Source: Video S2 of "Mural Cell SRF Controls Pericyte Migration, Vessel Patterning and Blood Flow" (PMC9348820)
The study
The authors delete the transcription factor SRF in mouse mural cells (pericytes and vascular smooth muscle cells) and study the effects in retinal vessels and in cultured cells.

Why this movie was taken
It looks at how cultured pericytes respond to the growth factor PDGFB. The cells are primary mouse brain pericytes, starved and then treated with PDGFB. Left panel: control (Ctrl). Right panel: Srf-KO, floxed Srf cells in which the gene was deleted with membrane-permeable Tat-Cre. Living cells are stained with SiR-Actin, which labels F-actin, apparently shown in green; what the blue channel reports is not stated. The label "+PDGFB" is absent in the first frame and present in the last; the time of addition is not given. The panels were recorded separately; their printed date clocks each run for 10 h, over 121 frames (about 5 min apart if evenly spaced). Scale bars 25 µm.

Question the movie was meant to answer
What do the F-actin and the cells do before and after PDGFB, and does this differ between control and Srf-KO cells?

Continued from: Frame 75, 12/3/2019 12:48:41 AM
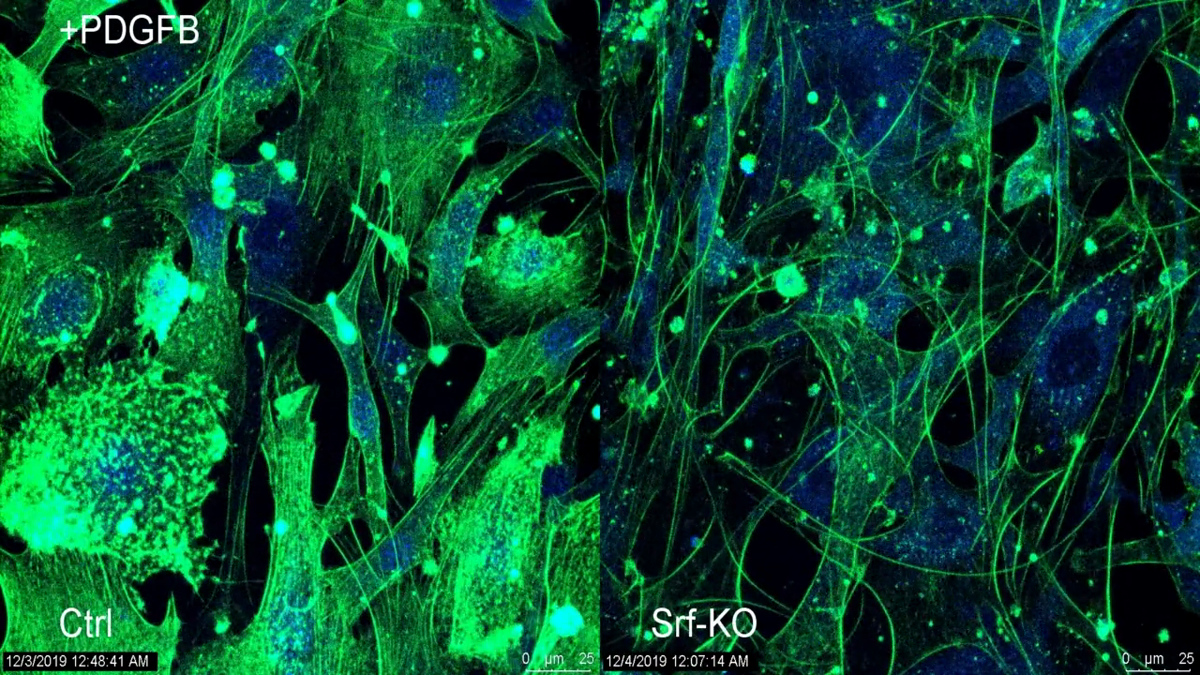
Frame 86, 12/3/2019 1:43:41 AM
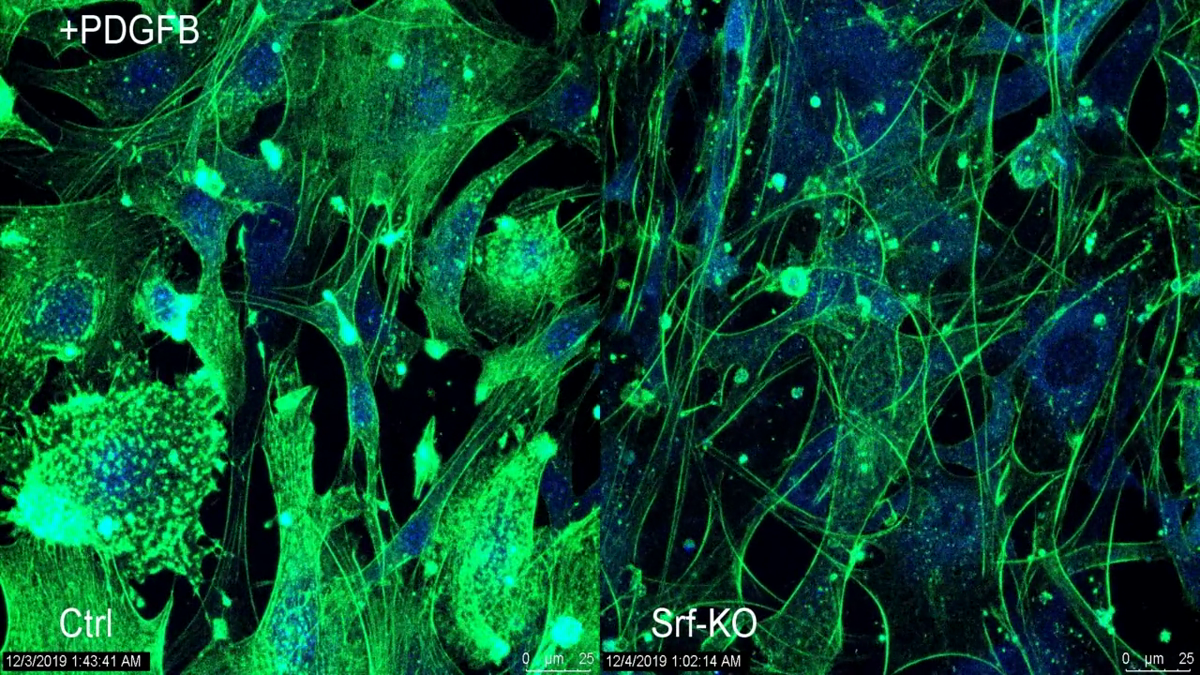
Control pericytes are now withdrawing in step with local gap opening, about five hours after the PDGFB label appeared. The compact actin-rich cell shrinks towards its side contact with a neighbour, opening a gap above by about 1:18 and a larger one below by 1:33. F-actin concentrates at that remaining contact, suggesting contraction against a surviving anchor. The large cell below also draws in, leaving spikes on its upper edge, which supports retraction fibres there. In the centre, the cell whose nucleus had turned back finally lets its thin lower tail go: after about 1:08 the tail pulls up and the nucleus moves a further 14 µm upward, as expected of delayed rear release. Neighbouring gaps merge behind it, isolating a bundle as a small actin-rich stub, while the Y-shaped neighbour narrows in place. Spreading continues at the upper right, where the radial-fibred cell becomes polygonal with taut edges, so control behaviour remains mixed.

Srf-KO pericytes also remodel: a long lower bundle bows into a tighter loop, probably through lost tension or a shifting anchor, and a teardrop-shaped, actin-rich cell at the upper right rounds up. Most other long bundles persist and gaps narrow only slightly, without comparably widespread cell withdrawal.

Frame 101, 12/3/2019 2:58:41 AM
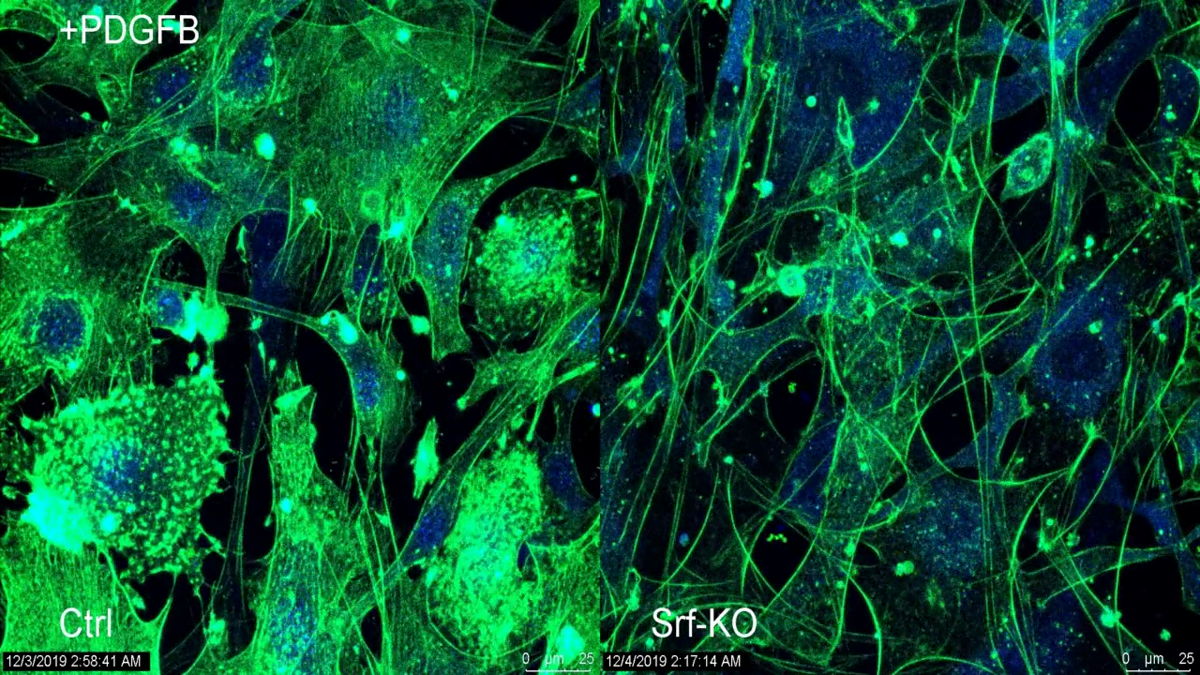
Control pericytes are still trading retraction for spreading about six hours after the PDGFB label appeared. The Y-shaped central cell, long stationary, turns to lateral protrusion: a thin sheet of diffuse, fine F-actin appears at its right side about 2:18 and is broad by 2:33, apparently its own although a neighbour overlaps nearby. Its nucleus shifts about 9 µm towards the fork, while the actin plug and long arm remain. The cell that had withdrawn its tail carries its nucleus about 16 µm farther up, into overlap with the broad cell above, so it continues away from its earlier path. The lower-centre pericyte also broadens into a neighbouring gap. To the left, by contrast, a fibre-rich tail withdraws steadily and packs into a dense mass, consistent with contraction after lost adhesion. At the lower right, the actin-rich cell loses its pointed tip by about 2:33 and its F-actin becomes coarser and patchier, much as in the large cell, suggesting this loss of order is spreading to more cells.

Srf-KO pericytes keep their long bundles. One central opening widens, but cell-free area overall still narrows slightly. The rounded cell at the upper right becomes lens-shaped, so individual shape change persists with slow space-filling.

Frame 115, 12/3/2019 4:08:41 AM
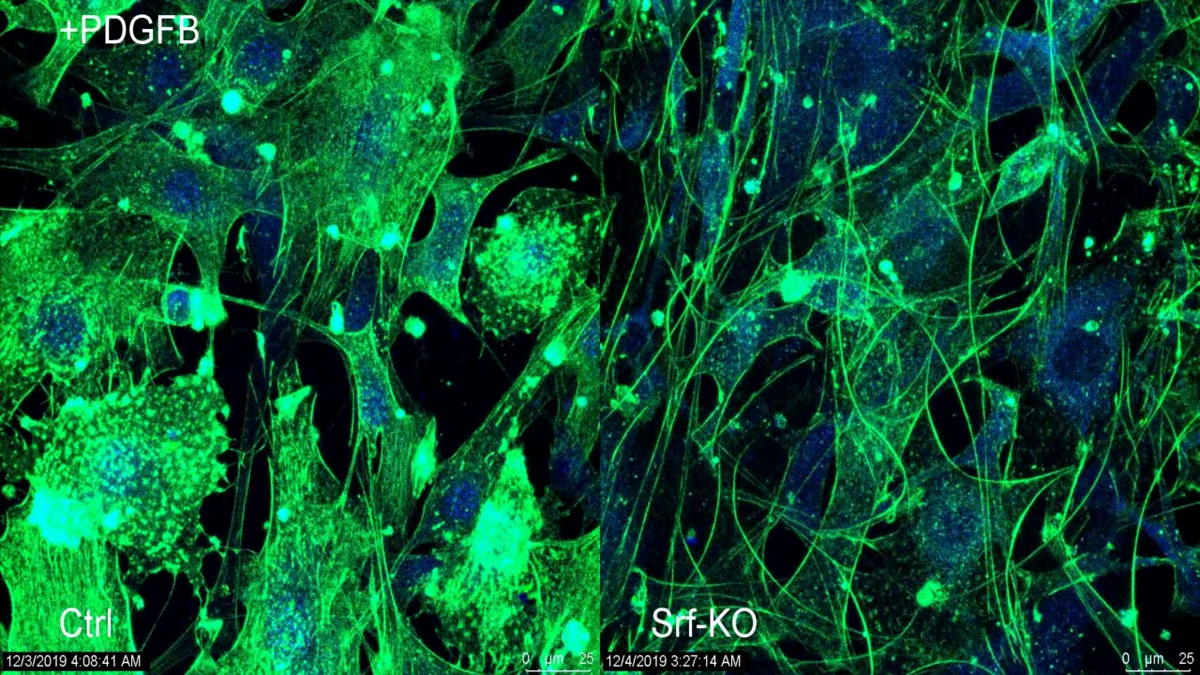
Control pericytes are withdrawing more than spreading about seven and a half hours after the PDGFB label appeared, as neighbouring protrusions fail around a shared gap. A broad tail above that gap narrows to a taper by about 3:23 and then draws back, leaving thin tethers, while the opposing actin-rich process narrows and collapses into a dense knot by about 3:53. This order suggests lost adhesion followed by actomyosin gathering. The lower-right cell contracts into a peaked mass over the same period, with F-actin packing centrally and a thin, stranded margin left behind. At the top, a broad cell pulls in its right side and builds a dense actin edge.

The Y-shaped cell loses much of its actin plug, but its long arm remains. Its fine-fibred sheet persists lower down, beside the actin stub, below taut, concave edges, so adhesion and tension are being redistributed. Above it, the nucleus that had moved upward reverses again and comes about 13 µm back down towards the fork.

In Srf-KO, the lens-shaped cell elongates, one central opening appears to fill with actin-poor cytoplasm and another widens. Most long bundles persist, so local remodelling continues without comparable collapse.

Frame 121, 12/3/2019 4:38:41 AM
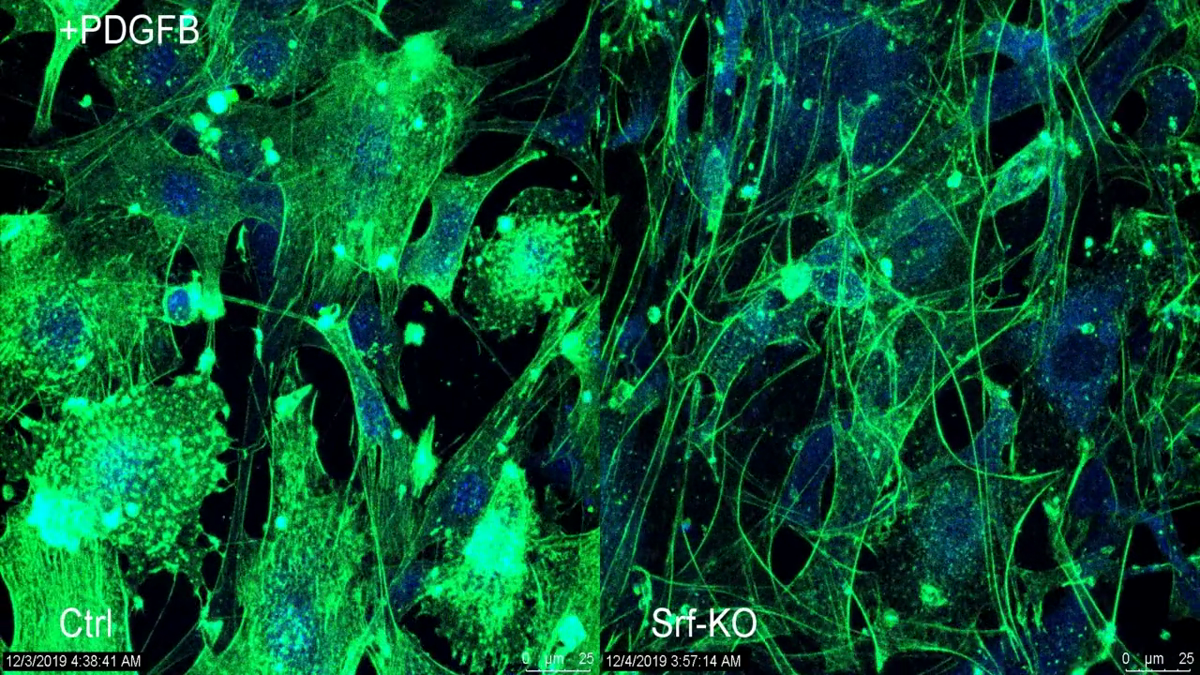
Control pericytes end the recording, about eight hours after the PDGFB label appeared, still exchanging space. In the centre, the Y-shaped cell narrows into a strap. Its concave upper edge collapses mainly after 4:23, and its side pulls into line with the long arm, which still holds, so tension probably now runs along one axis. The actin-poor neighbour, the cell whose nucleus has repeatedly changed direction, brings its nucleus alongside and keeps a thin process that separates from the strap as a gap opens. This is wandering rather than directed travel.

The broad cell above re-extends a thin, fibre-bearing sheet from its right side as its dense edge softens, so that contraction was reversible. At the upper left, a process thins to a stalk. The large and lower-right cells keep coarse, patchy F-actin.

Srf-KO pericytes keep their long bundles and most gaps, with slight reshaping. Their bundles now form a denser mesh than at baseline, and cell-free area is about half its starting value, so they have changed slowly rather than stayed static. A weaker early burst of spreading without SRF is supported, but a PDGFB-specific defect is not isolated, since control cells were restless beforehand.

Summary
Pericytes hold their shape and move by balancing actin-driven protrusion, myosin tension and adhesion. In other work, SRF controls contraction and motility genes in mural cells (PMC10454173), while PDGFB acts through PDGFRβ to promote mural-cell migration.

At 6:38 PM, control pericytes form a tensioned network with stress fibres and concave edges. Before the PDGFB label appears (8:33 PM), they already detach, recoil and re-spread. From about 8:53 to 9:18 they spread in a burst: cell-free space falls from about 16% to 7% of the field and straight bundles become less distinct. By 11:13 the gaps have largely reopened as cells break links, elongate and move. Until 4:38 AM they exchange space, while some withdraw into rounded forms with coarse, patchy F-actin and others keep aligned fibres.

Srf-KO pericytes start with little fibrous actin in their bodies but scattered long bundles. They also change abruptly at 8:53 to 9:18, losing some bundles, but their gaps narrow only briefly and then widen to about 24% by 10:28. Afterwards gaps slowly fill, to about 11%, and the bundles become a denser mesh.

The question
Partly answered. Before PDGFB, control cells have dense stress fibres and are restless, whereas Srf-KO cells have sparse actin and long, isolated bundles (6:38 PM). About 20 minutes after the label both cultures react together, so the knockout response looks altered and weaker, not absent. Controls spread strongly, then break apart and move until about 11 PM; knockouts release bundles, spread little and are quiet by 10:28. Controls do not uniformly gain stress fibres. After about 11 PM the difference is no longer simple immobility: knockout gaps turn over at least as much. In the paper's wound assay, controls close about 60% of the open area and knockouts about 20%, which supports poorer directed migration. A PDGFB-specific defect remains unproven, because control movement precedes the label, adding the factor may itself disturb cells or focus, there is no vehicle-treated culture, and one field per genotype was recorded separately.

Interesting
1. Two control cells develop coarse actin puncta and patches (from 9:48 PM in the large, already granular cell, and later at the lower right). These could be podosome-like structures, known in smooth muscle cells after phorbol ester (PMC4364673), or aggregates from stress or the dye, since natural-product actin probes can alter actin dynamics (PMC12684325). The change is clear; its identity is uncertain. Test with cortactin, vinculin and matrix-degradation assays, and with LifeAct plus vehicle.

2. Srf-KO bundles persist, curve into loops and increase after an early dip (9:18 PM to 4:38 AM), by about a third in traced length. Low-tension, slowly turning-over filaments could explain this; focus or dye accumulation might too. Confidence is moderate for the increase in visible bundles, low for new assembly. Test with laser cutting, actin FRAP, myosin staining and z-stacks.

3. A control nucleus travels about 25 µm in 45 minutes (10:28 to 11:13 PM), turns back, pauses, moves on when the lower tail releases (1:43 AM), then reverses again (4:08 AM). With PDGFB presumably in the bath there may be no gradient, so the factor could raise motility without setting direction. The reversals are clear, the cause speculative. Test with a PDGFB gradient, and by imaging paxillin and myosin during ROCK inhibition.

